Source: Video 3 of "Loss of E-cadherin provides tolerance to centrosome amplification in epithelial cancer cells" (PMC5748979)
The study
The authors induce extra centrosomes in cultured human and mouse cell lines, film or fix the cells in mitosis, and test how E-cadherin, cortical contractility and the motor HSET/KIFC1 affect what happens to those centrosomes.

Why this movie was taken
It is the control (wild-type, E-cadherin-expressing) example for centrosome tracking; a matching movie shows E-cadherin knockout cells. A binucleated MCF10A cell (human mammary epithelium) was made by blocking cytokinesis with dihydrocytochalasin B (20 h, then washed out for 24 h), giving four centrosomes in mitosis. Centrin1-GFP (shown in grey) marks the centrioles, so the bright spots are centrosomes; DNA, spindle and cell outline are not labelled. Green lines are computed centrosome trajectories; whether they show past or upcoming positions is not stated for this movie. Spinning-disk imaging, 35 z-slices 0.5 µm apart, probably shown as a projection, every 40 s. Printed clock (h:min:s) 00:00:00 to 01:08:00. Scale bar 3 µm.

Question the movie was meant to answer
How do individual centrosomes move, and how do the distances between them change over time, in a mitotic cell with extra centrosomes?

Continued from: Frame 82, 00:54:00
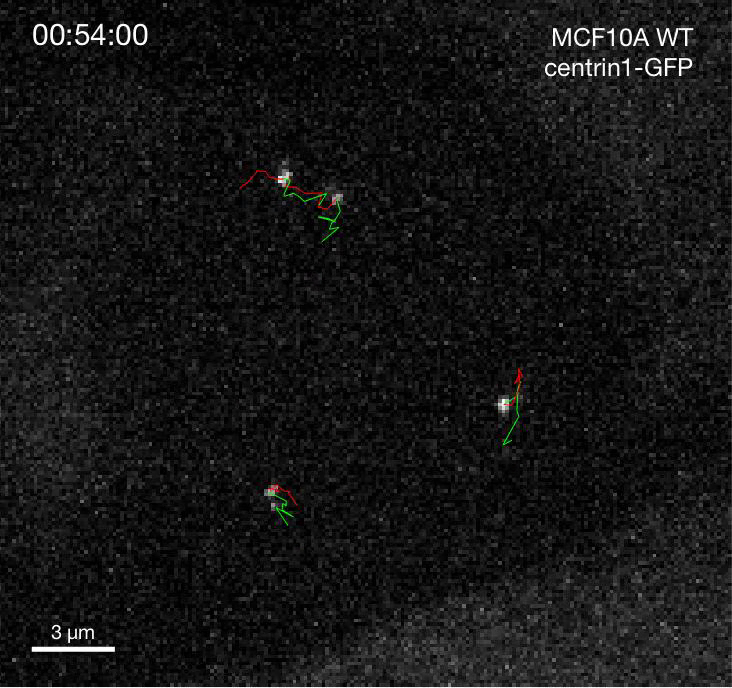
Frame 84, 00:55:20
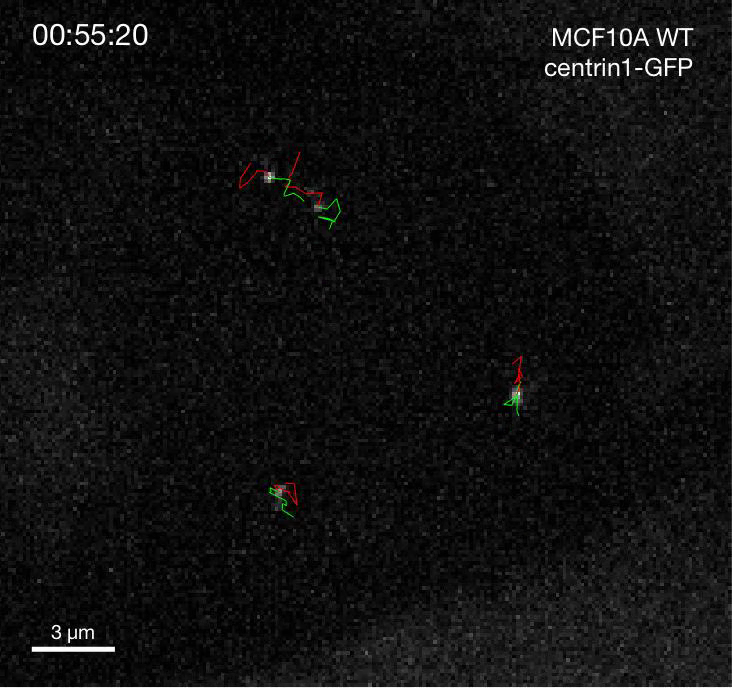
The upper pair stays linked while its axis turns, so the tether seems to fix the spacing more firmly than the angle. The lower member moves first, about 0.5 µm sideways around its nearly stationary partner by 54:40. Then both shift in the same direction, away from the lower-right centrosome, by about 0.4 µm each (near 0.6 µm/min). Their gap stays at 2.0 to 2.1 µm and the line joining them tilts by roughly 10°. A swivelling link of a few HSET-crosslinked microtubules would allow this, as could dynein pulling each by turns. The paths ahead again send the lower member along its partner's route.

The lower-right centrosome undoes its inward detour, moving back out about 0.3 µm and then 0.4 µm toward the pair's level, so that reversal was transient. The pair's sideways shift still leaves it 9.9 µm from the nearer member. The lower-left one moves only 0.3 µm inward. The lower two stay about 9 µm apart, and three potential poles remain.

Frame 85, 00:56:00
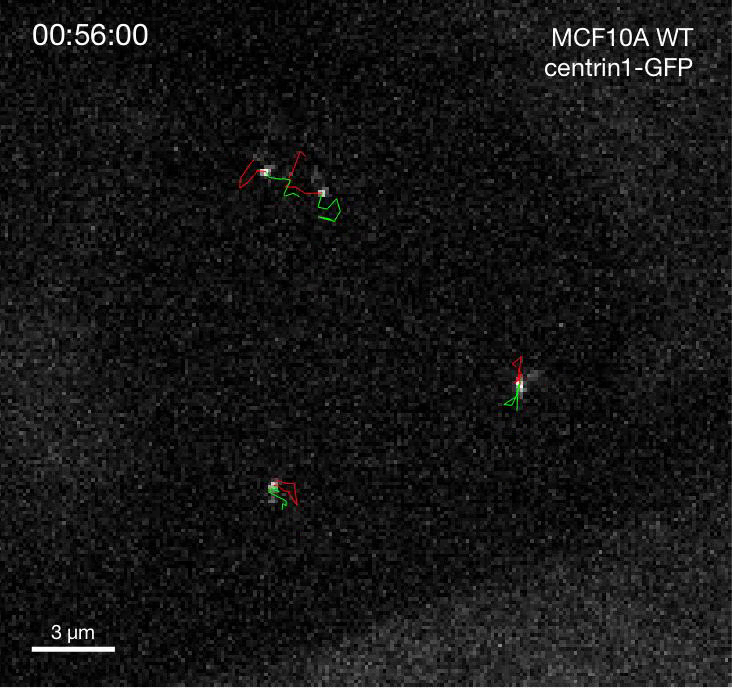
The upper pair swings back while staying linked, so the turn of its axis just before was a reversible rocking rather than a steady rotation. The lower member does most of the work, moving about 0.5 µm (near 0.8 µm/min) outward around its partner, while the top one edges only about 0.2 µm outward. Their axis tilts back by roughly 10°, undoing the previous tilt, while the gap, about 2.2 µm, barely changes. Rocking at nearly constant spacing still fits a tether that limits distance more than angle. A few HSET-crosslinked microtubules acting as a flexible link would allow this, with cortical dynein perhaps pulling the lower member sideways. The path ahead turns it back toward its partner's route, so I still expect it to follow.

The lower-right centrosome continues toward the pair's level by about 0.4 µm, but the lower member shifts too, leaving them about 10 µm apart. The pair and the lower-right centrosome share a slight movement in that direction, so some whole-cell drift is possible, though their unequal steps require local forces too. The lower-left one shifts about 0.3 µm outward, so the lower two remain over 9 µm apart and three potential poles persist.

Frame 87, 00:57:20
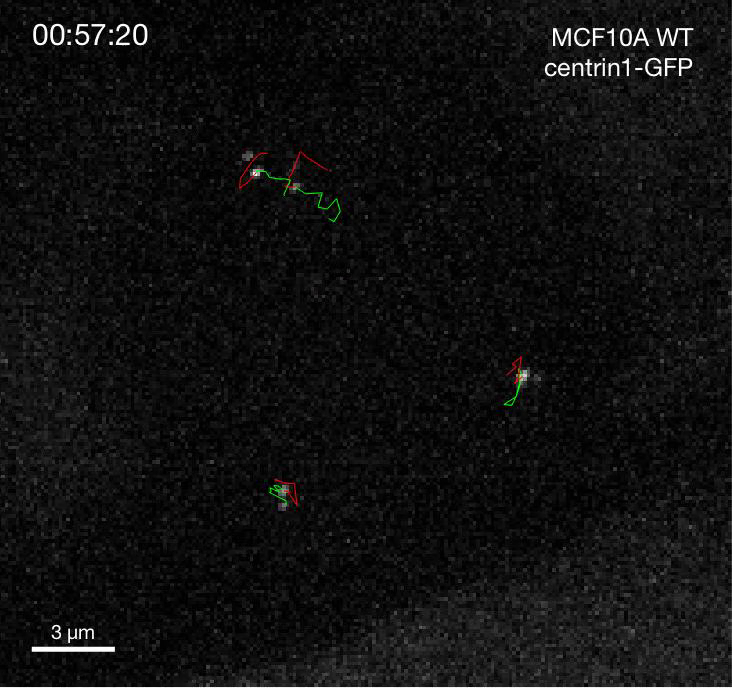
The lower member of the upper pair now follows its partner, as its path predicted, so the link holds while pulling the two closer again. It moves about 0.6 µm by 56:40 and another 0.5 µm by 57:20 (0.7–0.9 µm/min). The top one shifts about 0.3 µm the same way and then stays put, so the gap shrinks from 2.2 to 1.9 and then 1.5 µm. The lower member's fainter second centriole travels with it, so the whole centrosome is being moved. HSET drawing in crosslinked microtubules would explain this catch-up, though dynein pulling both along a common route remains possible. The paths ahead turn the lower member back, so the gap will probably loosen again rather than close.

The lower-right centrosome moves about 0.6 µm toward the pair's level by 56:40, then slips back slightly. The lower member's departure still leaves it 10.7 µm away. The lower-left one steps about 0.4 µm inward, but the lower two stay about 9.6 µm apart, so three potential poles persist.

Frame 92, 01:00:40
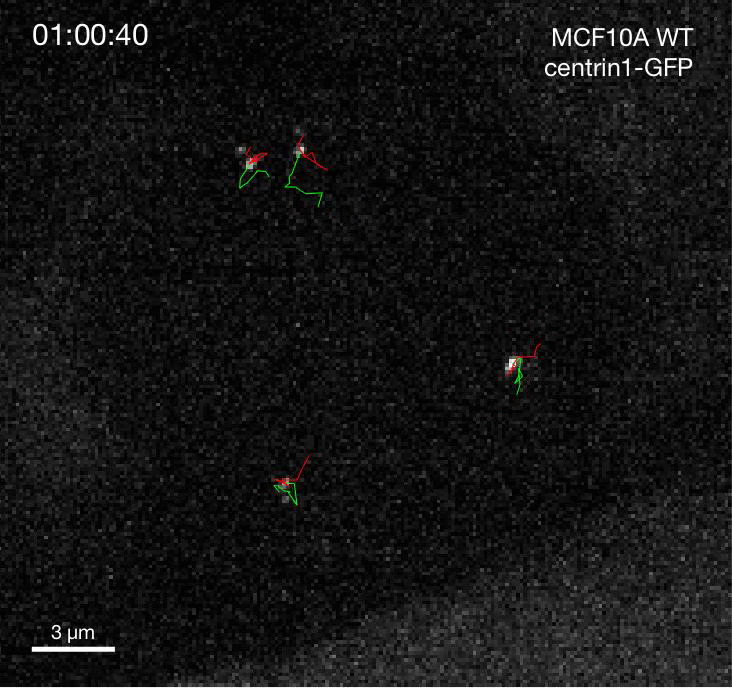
The upper pair swings through nearly 40° without separating, the clearest support yet for a link that limits spacing more than angle. The top centrosome moves first, about 0.5 µm outward by 58:00, while its partner starts a slow climb past it. By 59:20 their gap has loosened from 1.5 to about 1.9 µm, as expected. The top one then reverses, and in the last 40 s both run the same way, away from the lower two, at about 1.0 and 1.3 µm/min, with the spacing unchanged. The formerly lower member now sits farther out. A few HSET-crosslinked microtubules would permit this pivot and joint run, with dynein probably supplying the outward pull, although dynein acting on each separately remains possible.

The lower-right centrosome slips back, advances about 1 µm toward the pair's level by 01:00:00, then turns inward. The lower-left one's 0.4 µm excursion is largely undone. They remain over 9 µm apart, so an hour in, three potential poles persist. Extra centrosomes prolong mitosis in other work, but its stage is unseen here.

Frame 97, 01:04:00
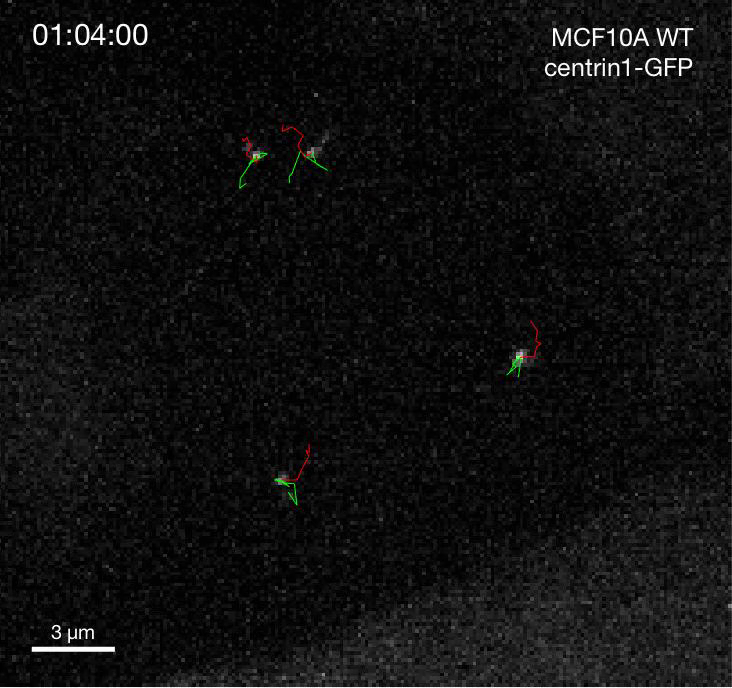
The upper pair makes a joint excursion and return, so its outward run has not carried it to a settled pole. Both members first move away from the lower-left centrosome's side of the cell: the former lower member goes furthest, about 1.2 µm by 01:02:40, while the top one follows by about 0.7 µm. The top one then snaps back about 0.8 µm in 40 s (1.2 µm/min) as its partner also turns. Their gap stretches from 1.8 to about 2.5 µm, then recoils to 2.0 µm, while their axis swings about 30° and roughly half back. Such stretch and recovery suit a compliant HSET-type link under fluctuating dynein pulls, although separate pulls remain possible. The paths ahead bring the two closer again.

The lower-right centrosome moves inward about 0.5 µm, then reverses outward, transiently opposite to the pair, which argues against whole-cell drift. The lower-left one only jiggles. The lower two end about 9.8 µm apart, so three potential poles persist, but their paths ahead head toward the pair's side.

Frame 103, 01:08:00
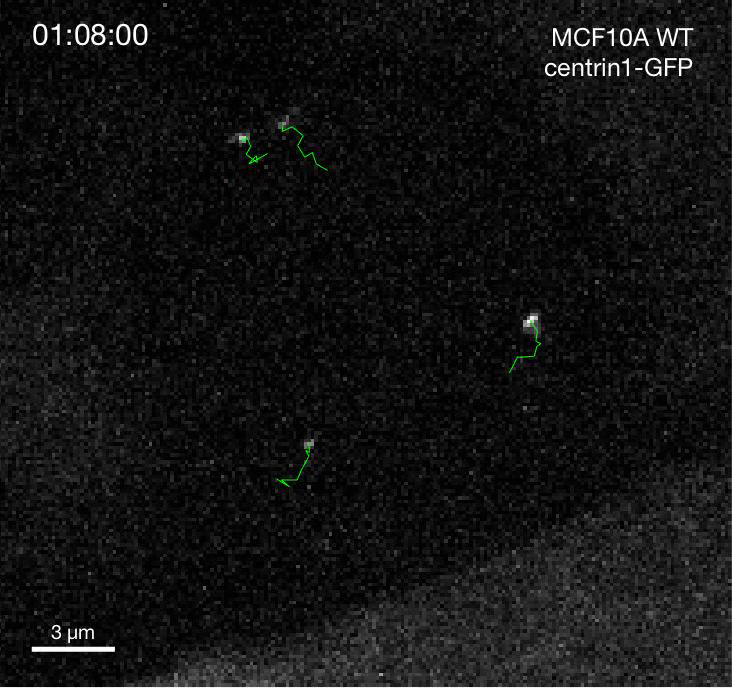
The cell ends the movie with its upper pair held together and the other two centrosomes single, so within 68 minutes it never clustered its extras into two poles. The pair draws in again, as its paths predicted: both members move the same way, away from the lower two (about 1.4 and 0.8 µm net). Their gap shrinks from about 2.1 to 1.6 µm, mostly after 01:06:00, which fits an HSET-type link reeling in slack, though common dynein pulling remains possible.

The lower two first step sideways by 0.5–0.6 µm, opposite to one pair member. Then all four centrosomes advance toward the pair's side. The lower-left one runs until 01:06:00 and slows, while the lower-right one pauses and resumes afterwards. Whole-cell drift probably contributes to this shared movement, since the edge of the diffusely bright region beside the lower two, probably a neighbouring cell, advances the same way; the staggered timing requires local forces too. The lower two close only from about 9.7 to 9.2 µm. The lower-left one stays more than 11 µm from the pair throughout, and the lower-right one recedes from about 10.6 to 11.5 µm because the pair moves off faster. A tripolar spindle remains possible, but the eventual division is not seen.

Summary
This mammary epithelial cell kept the four centrosomes left by a failed cytokinesis, and it brought them together only partly. In other work, HSET draws microtubule arrays together, Eg5 pushes them apart (PMC11287020), and dynein and cortical contraction also move poles. None of these is labelled here, so the forces are inferred.

Until about 26 min the centrosomes made independent runs with changing partners. The left and lower ones approached to 3.6 µm at 12:00, parted to 8.5 µm by 16:40, and reached 3.2 µm at 20:00 before parting again. From 21:20 to 28:40 all four drew inward overall. The left and right ones came within about 1.2 µm, then separated to about 4 µm by 34:00 and 8.5 µm by 40:40. The top centrosome then joined the former right one, at 2.1 µm by 47:20, while the former left one became the lower-left single. The new pair stayed within about 2.5 µm until 01:08:00, pivoting and moving jointly. The other two remained single, about 9–10 µm apart, so three potential poles persisted.

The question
The movie answers this clearly for the visible paths in this one cell, and only partly for mechanism or outcome. Individual centrosomes alternate pauses with directed runs and reversals, in bursts of 2–3.6 µm/min at their fastest, between about 14 and 27 min. Distances do not shrink steadily: pairs approach, fail and exchange partners (12:00–40:40). One durable close pair then forms (47:20–01:08:00), its gap mostly 1.2–2.5 µm, while each single centrosome ends more than 11 µm from it. The frames at 00:00:00, 00:21:20, 00:48:40 and 01:08:00 show this sequence. Depth may be lost in projection, and some tracks mismatch the centrin signal. In the matching E-cadherin knockout movie, two of four centrosomes close from about 8 µm at 8 min to about 1 µm by 24 min and the other two are still separate at 28 min. That cell therefore also ends with one pair and two singles, and one cell of each kind cannot establish the E-cadherin effect. Division is not seen here.

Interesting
1. The lasting pair pivots, including nearly 40° between 57:20 and 01:00:40, and rocks back and forth at other times, while its spacing stays limited. A flexible microtubule tether could explain this. I am confident of the motion but unsure of the cause. Imaging microtubules, acutely inhibiting HSET, or laser-cutting between the pair would test it.

2. Movement peaks between about 13 and 30 min (median step speed near 1 µm/min, against about 0.8 before) and then falls to about 0.7 and finally 0.6 µm/min. The cell settles into a triangle of one pair and two singles, roughly 9–12 µm on a side. A tripolar spindle may have formed and restrained its poles. My confidence is moderate for the change and low for the explanation. Labelled DNA, tubulin and kinetochores, filmed through anaphase, would show whether chromosomes bridge three poles.

3. Diffuse, brighter regions flank the darker area holding the four centrosomes from the first frames, and the one beside the lower centrosomes advances about 2–3 µm, mostly after about 25 min. They are probably neighbouring cells with more unbound centrin1-GFP, with the dark area marking the dividing cell. All four centrosomes shift away from the advancing edge together only in the last few minutes, so a neighbour pressing in, or the dividing cell drifting, cannot explain their earlier separate runs. E-cadherin contacts might transmit force there, but this is speculative, since no outline is labelled. A membrane marker, E-cadherin imaging and ablation of the neighbour or junction would test it.

